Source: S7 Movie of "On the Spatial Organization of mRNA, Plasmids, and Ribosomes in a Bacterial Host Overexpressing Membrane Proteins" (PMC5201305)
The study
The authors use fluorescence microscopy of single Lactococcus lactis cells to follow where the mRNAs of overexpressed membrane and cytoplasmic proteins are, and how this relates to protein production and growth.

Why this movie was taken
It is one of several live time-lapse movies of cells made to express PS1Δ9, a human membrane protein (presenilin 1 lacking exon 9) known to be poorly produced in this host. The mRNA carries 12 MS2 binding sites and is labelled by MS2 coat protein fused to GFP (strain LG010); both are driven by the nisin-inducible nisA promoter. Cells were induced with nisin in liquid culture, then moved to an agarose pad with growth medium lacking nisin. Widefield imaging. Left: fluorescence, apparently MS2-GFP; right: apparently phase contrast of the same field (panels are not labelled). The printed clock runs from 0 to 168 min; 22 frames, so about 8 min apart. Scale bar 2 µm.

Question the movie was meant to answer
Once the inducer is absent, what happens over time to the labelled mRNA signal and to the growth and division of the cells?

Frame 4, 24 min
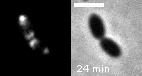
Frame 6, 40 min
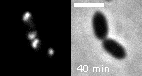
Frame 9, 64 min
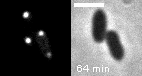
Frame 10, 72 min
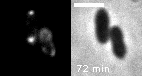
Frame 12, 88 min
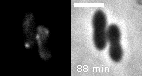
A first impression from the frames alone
Clusters round up into compact foci, then loosen within about one frame interval. Seen: lobed patches at 40-48 min become small round foci by 56-64 min. The less-labelled daughter's foci are then replaced by broad dim patches between 64 and 72 min, and the sister's change by 80 min. Visible label is mostly retained at this step. Inference: slow coarsening followed by abrupt loosening with little loss of label suggests a threshold, such as a condensate-like assembly losing RNA valency or a change in cytoplasm, rather than gradual first-order loss of bound coat protein. Saturated peaks limit the label balance, and one focal plane leaves some uncertainty.

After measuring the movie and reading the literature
MRNA clusters round up, then fall apart
In two bacteria recovering from forced production of a foreign membrane protein, labelled mRNA patches tighten into round spots and then spread through the cell over two to three frames, a sequence the source paper already describes and draws.

What cannot be settled comes first. The label reports coat protein, not mRNA directly; bright peaks are saturated; frames are 8 min apart. A sharp threshold or a condensate mechanism cannot be tested here, and the claim of a one-frame change came out against in 2 of 4 dispersing cells.

The shape changes themselves are real. In both Lactococcus lactis cells of this movie the mRNA label becomes more compact. Pixels carrying half of the label fall from 63 to 31 in the upper-left cell by 64 min, and from 43 to 32 in its sister by 56 min. Capping the bright pixels leaves the trend, clear in the first cell and weak in the second. The sister's label then spreads over two frames (32, 48, 111 pixels) and the other cell's over three (31, 37, 70, 99). Phase sharpness stays stable, while the same measure finds a truly blurred frame in S6.

Most label is still present when clusters loosen: the panel total is 27.9k at 64 min and 31.3k at 72. One cell nevertheless falls slightly, and in S6 the total rises from 55k to 99k around dispersal, so strict conservation is not shown.

In S6 both cells disperse, one mainly in a single interval and one gradually; compaction beforehand is clear by measurement only in the first. The non-growing S5 cells compact but do not disperse, so compaction does not require growth. The bcaP control shows no compaction. S3 is too short.

These S7 cells were never arrested. They grew at 0.29 per h until 64 min and 0.47 per h over the next 40 min. The faster growth around dispersal is suggestive only, from one pair with touching masks.

The source paper already states the sequence, crescents to Gaussian spots to smaller foci to nothing, draws it in Fig 2D, and discusses 'sudden release' of transcripts. Its ribosome and growth data link clearance to recovery. Figures 3 and S3 place the clusters apart from protein aggregates and DnaK.

My reading is the paper's: clusters are reorganised and released. What triggers release, and whether intact mRNA or freed coat protein spreads, is untested. Synthetic RNA-coat-protein granules at E. coli poles (PMC9649756) are a caution, although FISH without MS2-GFP also finds polar PS1Δ9 clusters. What remains new is slight: sisters out of step, and disassembly before most label loss, in two cells.

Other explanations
1. RNA decay frees MS2-GFP while total GFP persists (about 35%; may be the trigger of the above). For: late uniform haze; MS2-GFP alone is diffuse. Against: discrete secondary foci after dispersal in S6 at 288 min and S7 at 104 min, though these could be remnants.
2. Sharp threshold or phase transition (about 10%). For: 48 to 111 px (S7 right) and 63 to 192 px (S6 top) in one interval. Against: 2 of 4 cells are gradual, haze precedes the step, 8-min sampling.
3. Focus or tilt (about 5% for the main change). Against: stable phase sharpness; repeat in S6. Tilt of single foci is not excluded, as the cells pivot between 56 and 64 min.
4. Coat-protein or hairpin-array contribution to clustering (about 20%). For: synthetic hairpin RNA-coat-protein puncta at E. coli poles. Against: polar PS1Δ9 foci by FISH without MS2-GFP; aggregation-deficient coat protein chosen; bcaP with the same array rarely forms polar clusters (Fig 1F).
5. Mechanical effect of daughter pivoting (about 8%). Against: in 1 of 1 other case, S6, the pivot (by 216-224 min) precedes top-cell dispersal by several frames.
6. Saturation or display artefact for rounding (about 5%). Against: capped measure agrees, but only weakly in the right cell.
7. Bleaching (under 3%): cannot move label into the cell body.

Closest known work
PMC5201305 (source, opened): nearest; same mRNA, same sequence stated and drawn, 'sudden release' included. What is left is only two-cell step timing, sisters out of step, and a rough label balance.
PMC9649756 (opened, passages): synthetic hairpin RNA with phage coat proteins forms gel-like puncta at E. coli poles, with hairpin-number-dependent shedding. Same: polar RNA/coat-protein puncta. Differs: non-coding RNA, no rounding then dispersal in recovering cells in the passages read.
PMC7757671 (abstract only): Caulobacter BR-bodies dissociate by degrading internal mRNA. Differs: RNase E scaffold.
PMC13386906 (abstract only, review): protein-RNA aggresomes and dormancy recovery. Differs: natural stress condensates.

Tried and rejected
Automated lineage split mixed cells after contact; replaced by manual lines, which were shifted 2 px as a check. One-frame threshold as a general rule: rejected, 2 of 4 cells gradual. Strict label conservation: withdrawn after S6 totals nearly doubled. 'Cells leaving growth arrest': withdrawn for S7, which grew from the start. Focus change and saturation as sole causes: not supported by phase sharpness and capped measure. Pivoting as trigger: not supported by S6.

